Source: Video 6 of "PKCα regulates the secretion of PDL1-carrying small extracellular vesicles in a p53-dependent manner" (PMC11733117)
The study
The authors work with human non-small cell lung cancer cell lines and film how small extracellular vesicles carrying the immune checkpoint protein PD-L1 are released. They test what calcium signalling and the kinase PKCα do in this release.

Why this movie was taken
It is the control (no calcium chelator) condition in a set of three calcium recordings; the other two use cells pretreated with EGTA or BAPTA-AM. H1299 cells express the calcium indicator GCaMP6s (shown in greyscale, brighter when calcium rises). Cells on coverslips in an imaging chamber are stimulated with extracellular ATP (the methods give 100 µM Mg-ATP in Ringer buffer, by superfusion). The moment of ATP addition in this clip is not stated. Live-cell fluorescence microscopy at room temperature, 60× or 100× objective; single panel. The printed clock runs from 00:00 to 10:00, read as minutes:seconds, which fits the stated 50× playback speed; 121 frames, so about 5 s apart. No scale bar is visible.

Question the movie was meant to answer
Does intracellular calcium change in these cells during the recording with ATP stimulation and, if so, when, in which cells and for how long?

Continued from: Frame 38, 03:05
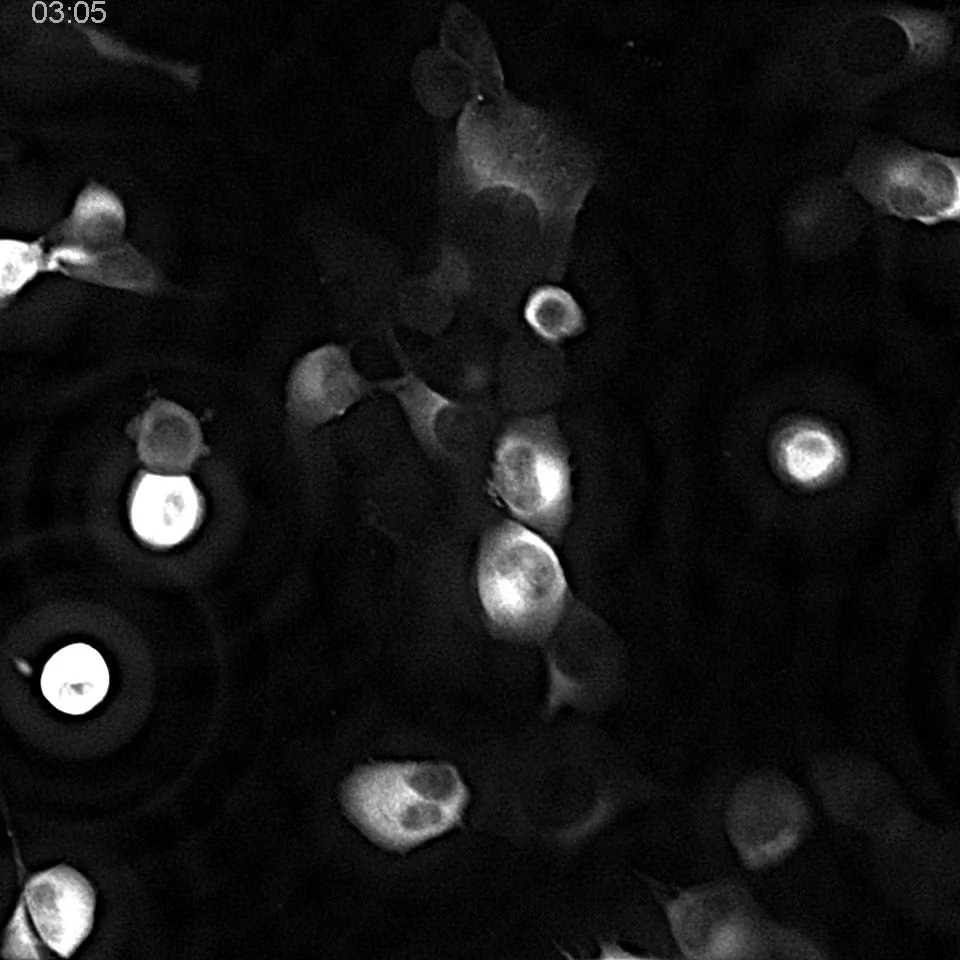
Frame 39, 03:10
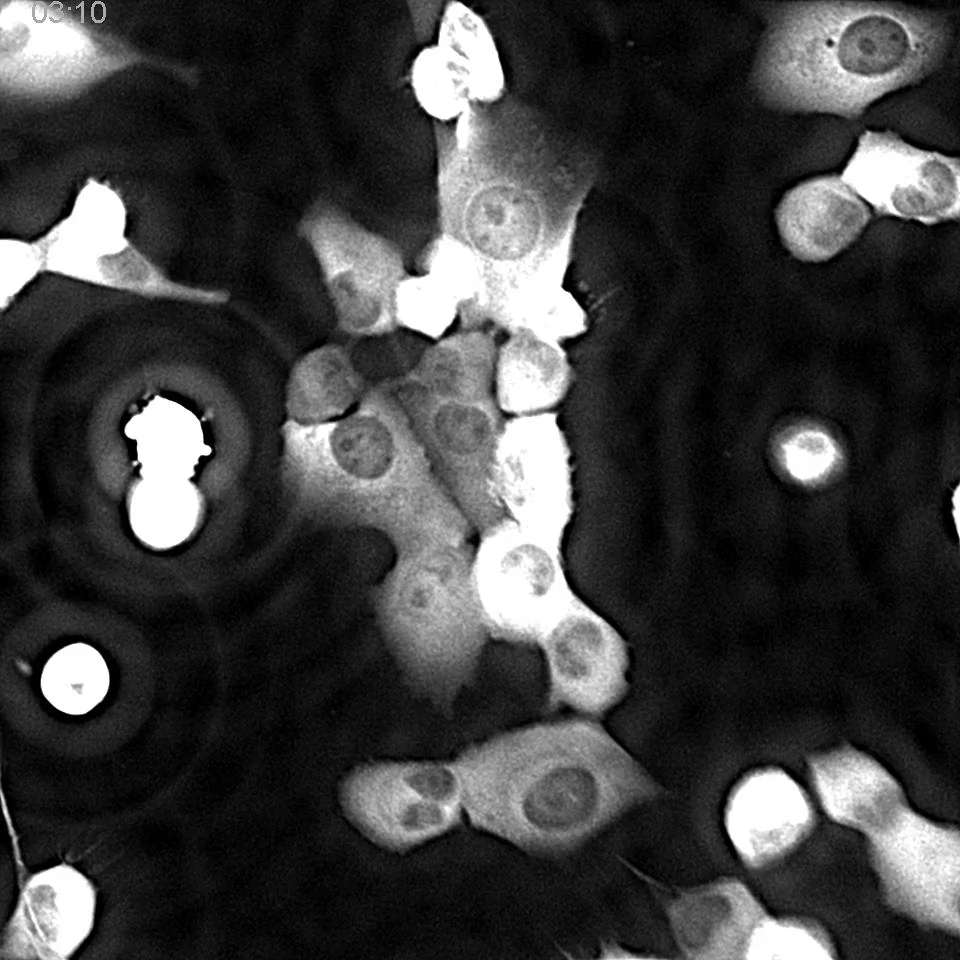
The H1299 cells have now almost all joined the calcium response, so the unevenness at 03:05 was mostly latency, not missing receptors. The upper cell of the touching pair and the top pair go from near baseline to saturated GCaMP6s signal within five seconds, and flat cells that were almost invisible light up whole.

Calcium has crossed individual cells as a wave. The large flat cell's lower half was still near rest at 03:05 behind the front; now both its ends are raised about ten- to twelvefold, and the lower end looks brightest only because it is thicker or holds more sensor. Calcium sensitising neighbouring IP3-gated ER channels probably carries this front, though entry could add to it. Nuclei brighten too but stay darker than cytoplasm, fitting calcium passing through nuclear pores to the little sensor inside.

The compact cell's bright ring is lost in a saturated patch, perhaps partly its lit neighbour; if it has responded, heavy sensor loading becomes likelier than calcium overload. The two-nucleus cell, an early responder, dims slightly, possibly as pumps begin clearing calcium. Clipping hides most peak heights.

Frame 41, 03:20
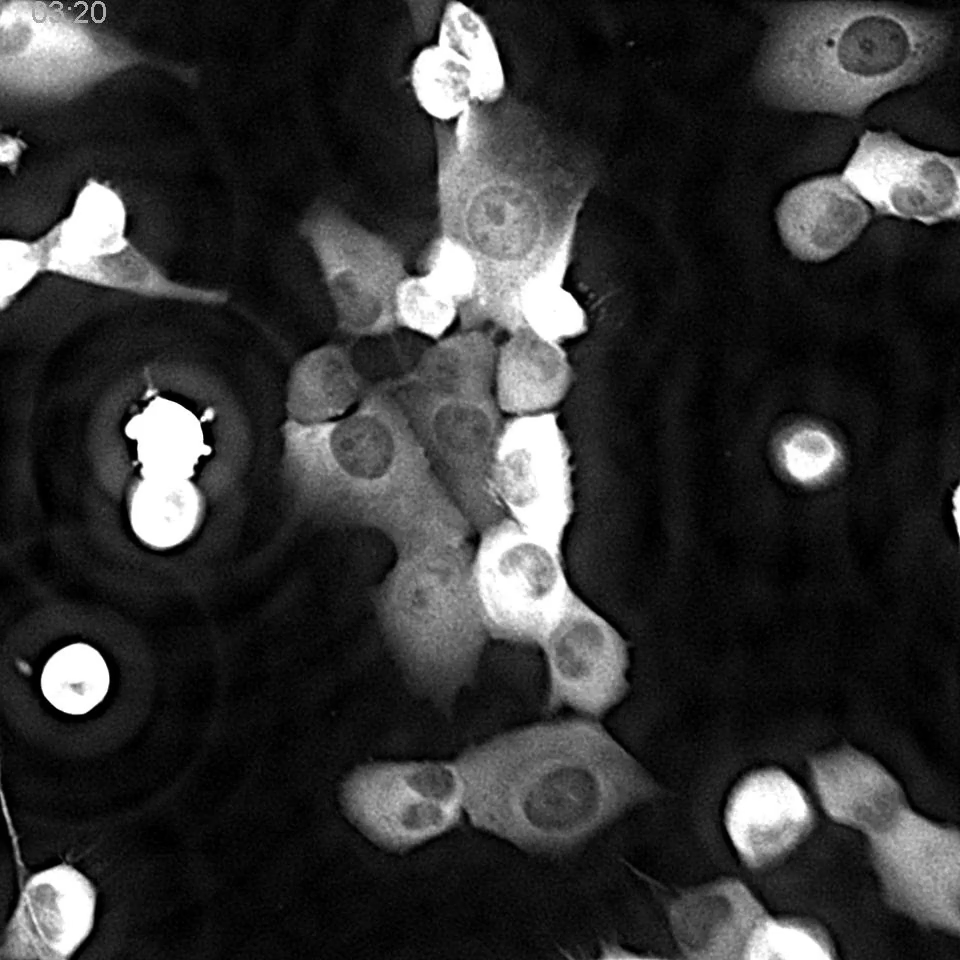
The H1299 cells are now past their calcium peak and beginning to clear it. GCaMP6s falls through both five-second steps in most flat cells and in the rounded cell at the top of the central chain, but stays well above baseline. The two-nucleus cell and the isolated rounded cell change much less, so the decline is not a uniform exposure drop.

Falling IP3 and closing ER channels would let ER and plasma-membrane pumps outpace release. Store-operated entry could sustain the remaining signal, and slow calcium unbinding from GCaMP6s also stretches the apparent fall.

Nuclear detail returns in the brightest chain cell, and the large flat cell has dropped modestly along its whole length, so calcium has evened out behind its front. Several rounded cells remain clipped, which may hide their decay.

The upper cell of the touching pair now shows a thin process and a clearer side knob at its surface. These may be newly extended, or existing protrusions made visible by calcium-bound sensor; vesicle release cannot be inferred.

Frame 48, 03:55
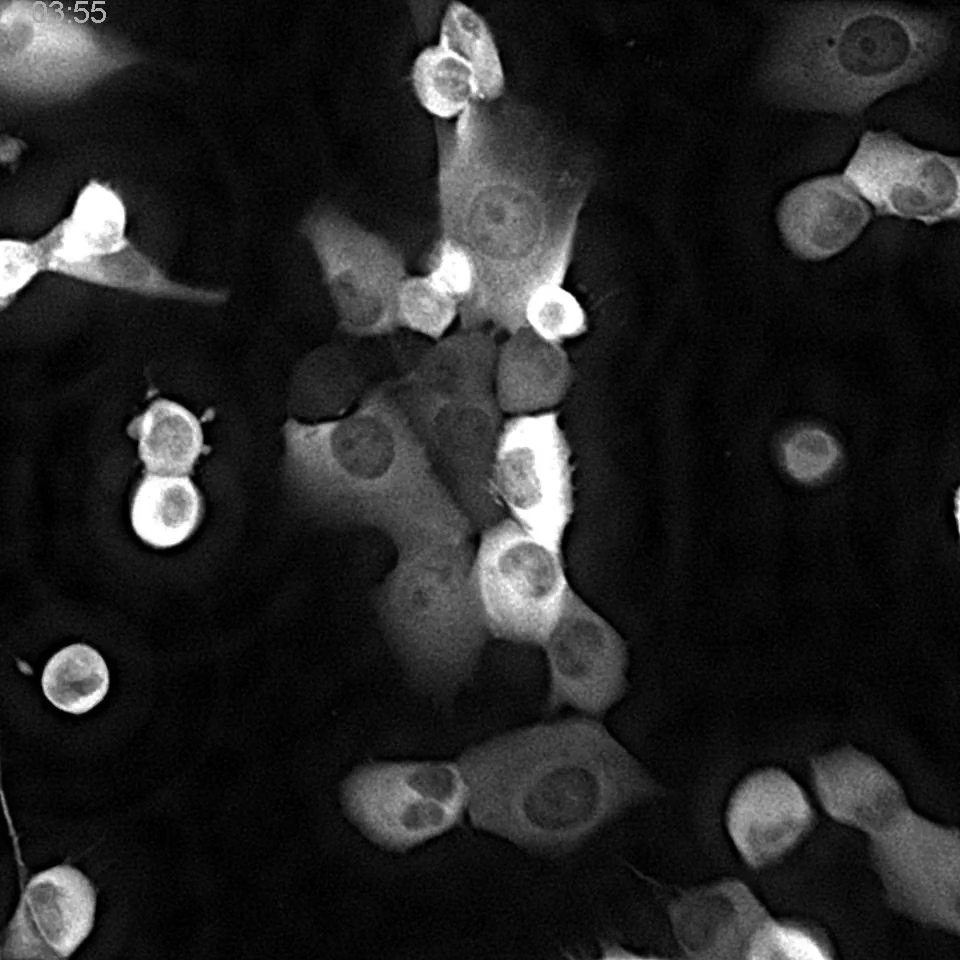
The H1299 cells are now clearing calcium, each on its own schedule. The small rounded cell left of the central cluster fades almost to background, with most of its drop after 03:45. The touching pair's upper cell then leaves saturation and shows its nucleus, and the lone sphere follows. The two brightest chain cells and the two-nucleus cell stay high, so bleaching is not the main cause.

The upper cell of the pair responded later than its partner yet dims further, so response order does not set recovery order. ER and plasma-membrane pumps probably outpace fading IP3-driven release sooner in some cells, while continued release or store-operated entry may hold others up about 50 seconds after onset.

The compact cell's ring and nucleus reappear, suggesting that it responded and is recovering, which favours heavy sensor loading over calcium overload. The pair's knobs persist as its thin process fades with the cell body, so calcium-bound sensor probably made that process visible.

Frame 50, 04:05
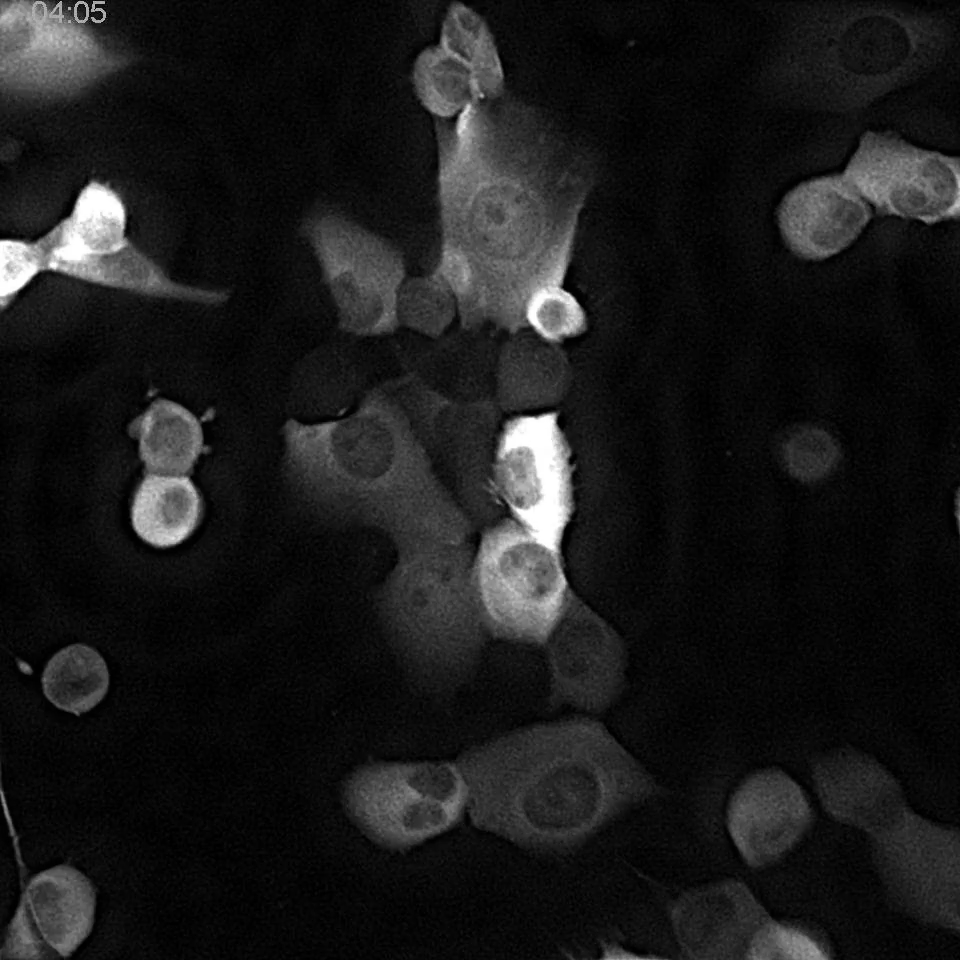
The H1299 cells are clearing calcium faster, and many now approach baseline about a minute after onset. GCaMP6s drops sharply in the lone sphere, the top pair, the isolated rounded cell and the two small rounded cells against the large flat cell. The brightest chain cell barely changes, and the cell below it and the two-nucleus cell beneath the chain stay well raised, so this is not an exposure drop.

With store release fading, ER and plasma-membrane pumps are probably winning in most cells, while continued release or entry sustains the others. GCaMP6s binds calcium cooperatively, so its signal can fall steeply from a gentler calcium decline, and earlier clipping hides when that decline began. Separated cells recovering together could reflect similar intrinsic timing or falling bath ATP; the frames cannot decide.

The compact cell's nucleus is clearer inside a still-bright ring, consistent with recovery. The pair's upper cell keeps its knobs as its calcium falls, so these protrusions do not depend on the raised signal.

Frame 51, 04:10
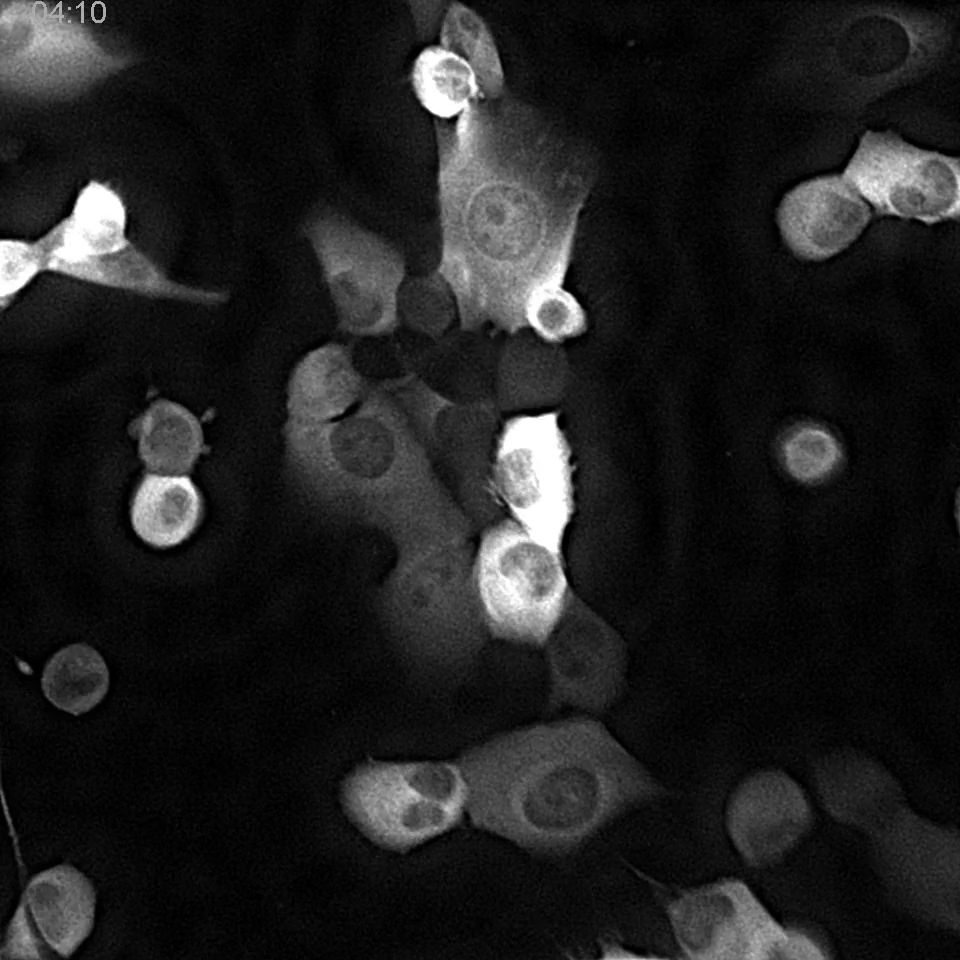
Many H1299 cells now start a second calcium rise while a few keep clearing, so the 04:05 decline was not a final return to baseline. Within five seconds GCaMP6s more than doubles in the rounder cell of the top pair and the isolated rounded cell, and a nearly invisible rounded cell bordering the flat cell left of the chain lights up again. The two-nucleus cell, the two brightest chain cells, the large flat cell and cells at the bottom edge climb too.

Several of these also led at 03:05, which suggests that some cells are quicker to respond, whether the trigger is renewed ATP or a cycle started by the first rise. The order is not fixed: the lone sphere led before but now dims slightly, along with the pair's upper cell and the lower-right cells. Free spread between neighbours is unlikely, since separated cells rise together. Renewed IP3-driven release as ER channels recover from calcium inhibition is a possible mechanism, with entry helping to refill the stores. In other cells such repeats can recruit PKCα repeatedly; GCaMP6s does not report that here.

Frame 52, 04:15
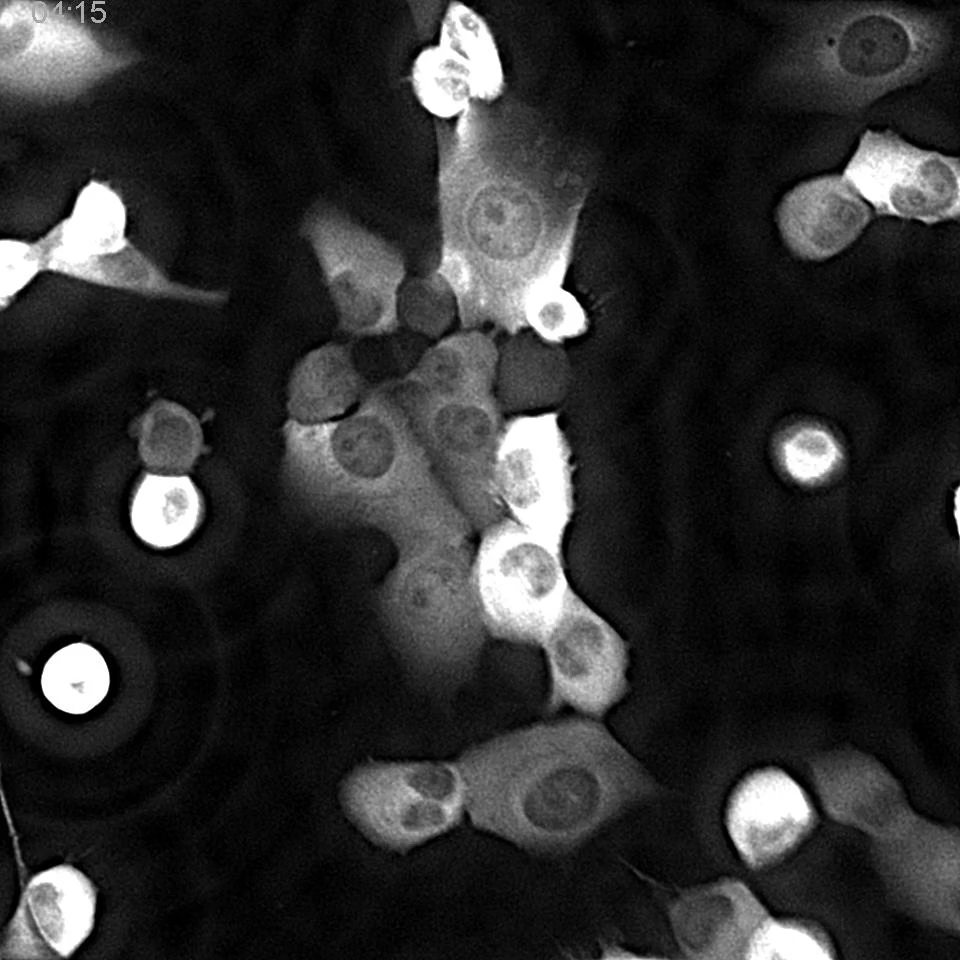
The H1299 cells now widen the second calcium rise into most of the field, about 70 seconds after the first. Within five seconds GCaMP6s jumps about fivefold in the lone sphere and fourfold in the lower-right rounded cell and the lowest chain cell. The lower cell of the touching pair and the top pair's other cell also surge, while the flat cells beside the chain brighten roughly twofold. The rises at 04:10 were therefore the leading edge of this event. Renewed or fluctuating ATP fits, as does repeated IP3-driven release with similar timing across cells.

Participation remains uneven: the touching pair's upper cell stays low, the two-nucleus cell has levelled off, and the rounded cell bordering the flat cell is already fading. The rounded cell capping the chain and the two small rounded cells against the large flat cell are only starting. The lone sphere's steep rebound shows that it can signal again after nearly clearing its calcium, so any desensitisation or store depletion was incomplete.

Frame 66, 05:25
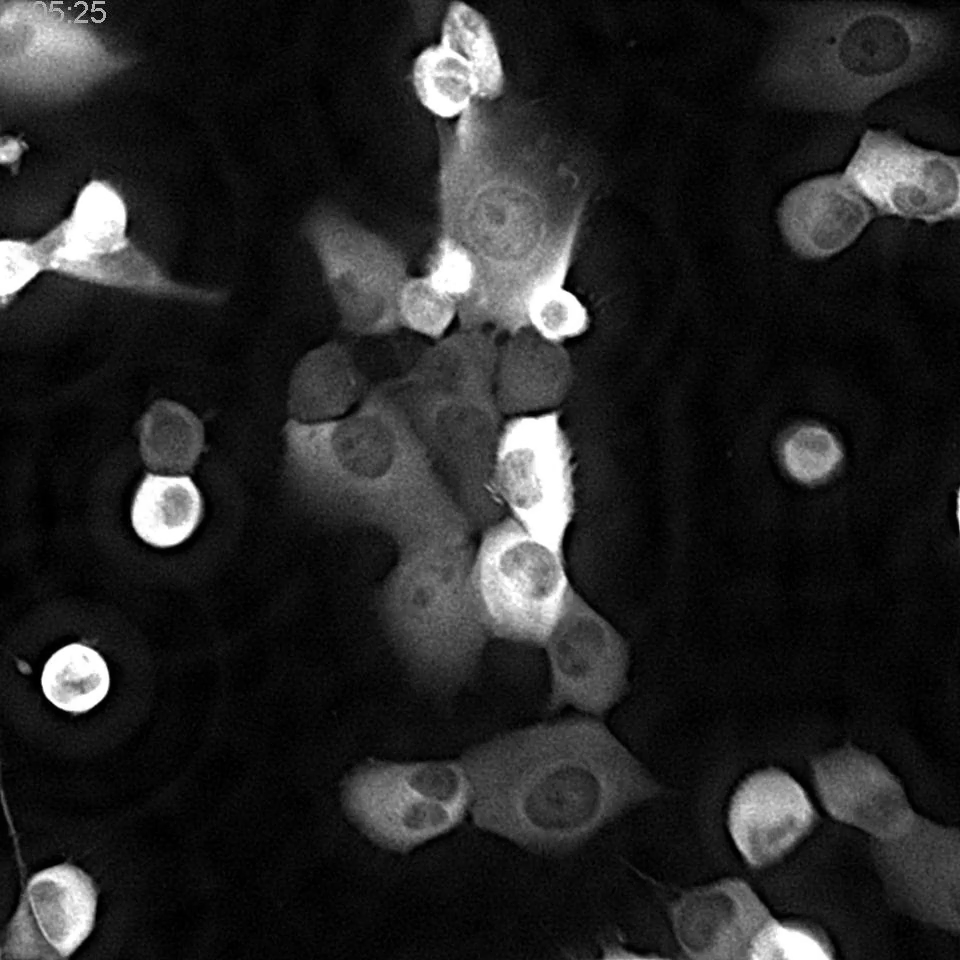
The second calcium rise in these H1299 cells finishes recruiting stragglers by about 04:25, then gives way to slow, uneven clearance. The rounded cell at the top of the chain lights up after its neighbours and falls over the next minute to less than half its second peak, still about three times its resting level. The two small rounded cells against the large flat cell also surge late, but stay bright. This wider stagger than at 03:05 modestly favours each cell's own store and receptor recovery, though uneven ATP delivery still fits.

From about 05:10 the decline steepens together in separated cells, including the lowest chain cell and the lower-right rounded cell, as it did before 04:05. The touching pair's upper cell stays low and steady, perhaps refractory or store-depleted, so a lamp or focus change does not explain this. The lone sphere, the pair's lower cell and the brightest chain cell remain high about 70 seconds on, which suggests continued release or entry. The shared fall could be the end of the response or the trough of another cycle; no third rise has appeared yet.

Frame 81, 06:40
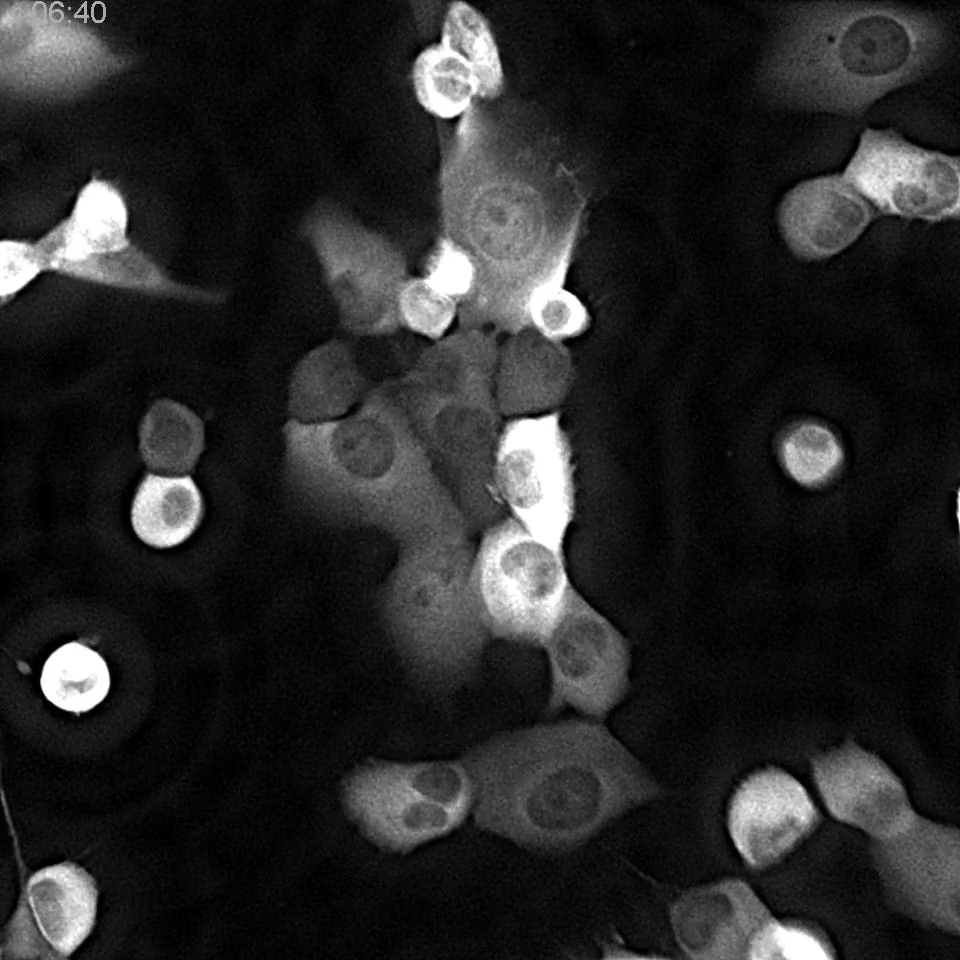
The H1299 cells make a third shared calcium rise, weaker than the second and about 85 seconds after it, then settle at uneven plateaus. GCaMP6s bottoms out at 05:25–05:35 and rebounds by 05:40–05:50 in most cells: the lone sphere gains about half, the lower-right rounded cell about 60%, and the lowest chain cell doubles. The rounded cell at the top of the chain follows last, doubling by 05:50. The touching pair's upper cell stays flat, which argues against a lamp or focus change.

Isolated cells take part, so contact is not needed. Intrinsic cycles started together, or fluctuating bath ATP, both fit; densely seeded HeLa cells given 100 µM ATP also oscillate [PMC4580325].

The brightest chain cell, the cell below it and the lone sphere stay high more than three minutes after onset. Entry balanced by pumps is likely. Cells pretreated with EGTA show no rise in the companion recording, which fits, though EGTA may also empty the stores.

The lone sphere shows an irregular dark band rather than a round nucleus. It may be a mitotic cell whose condensed chromosomes exclude the sensor, so calling this area its nucleus was too certain.

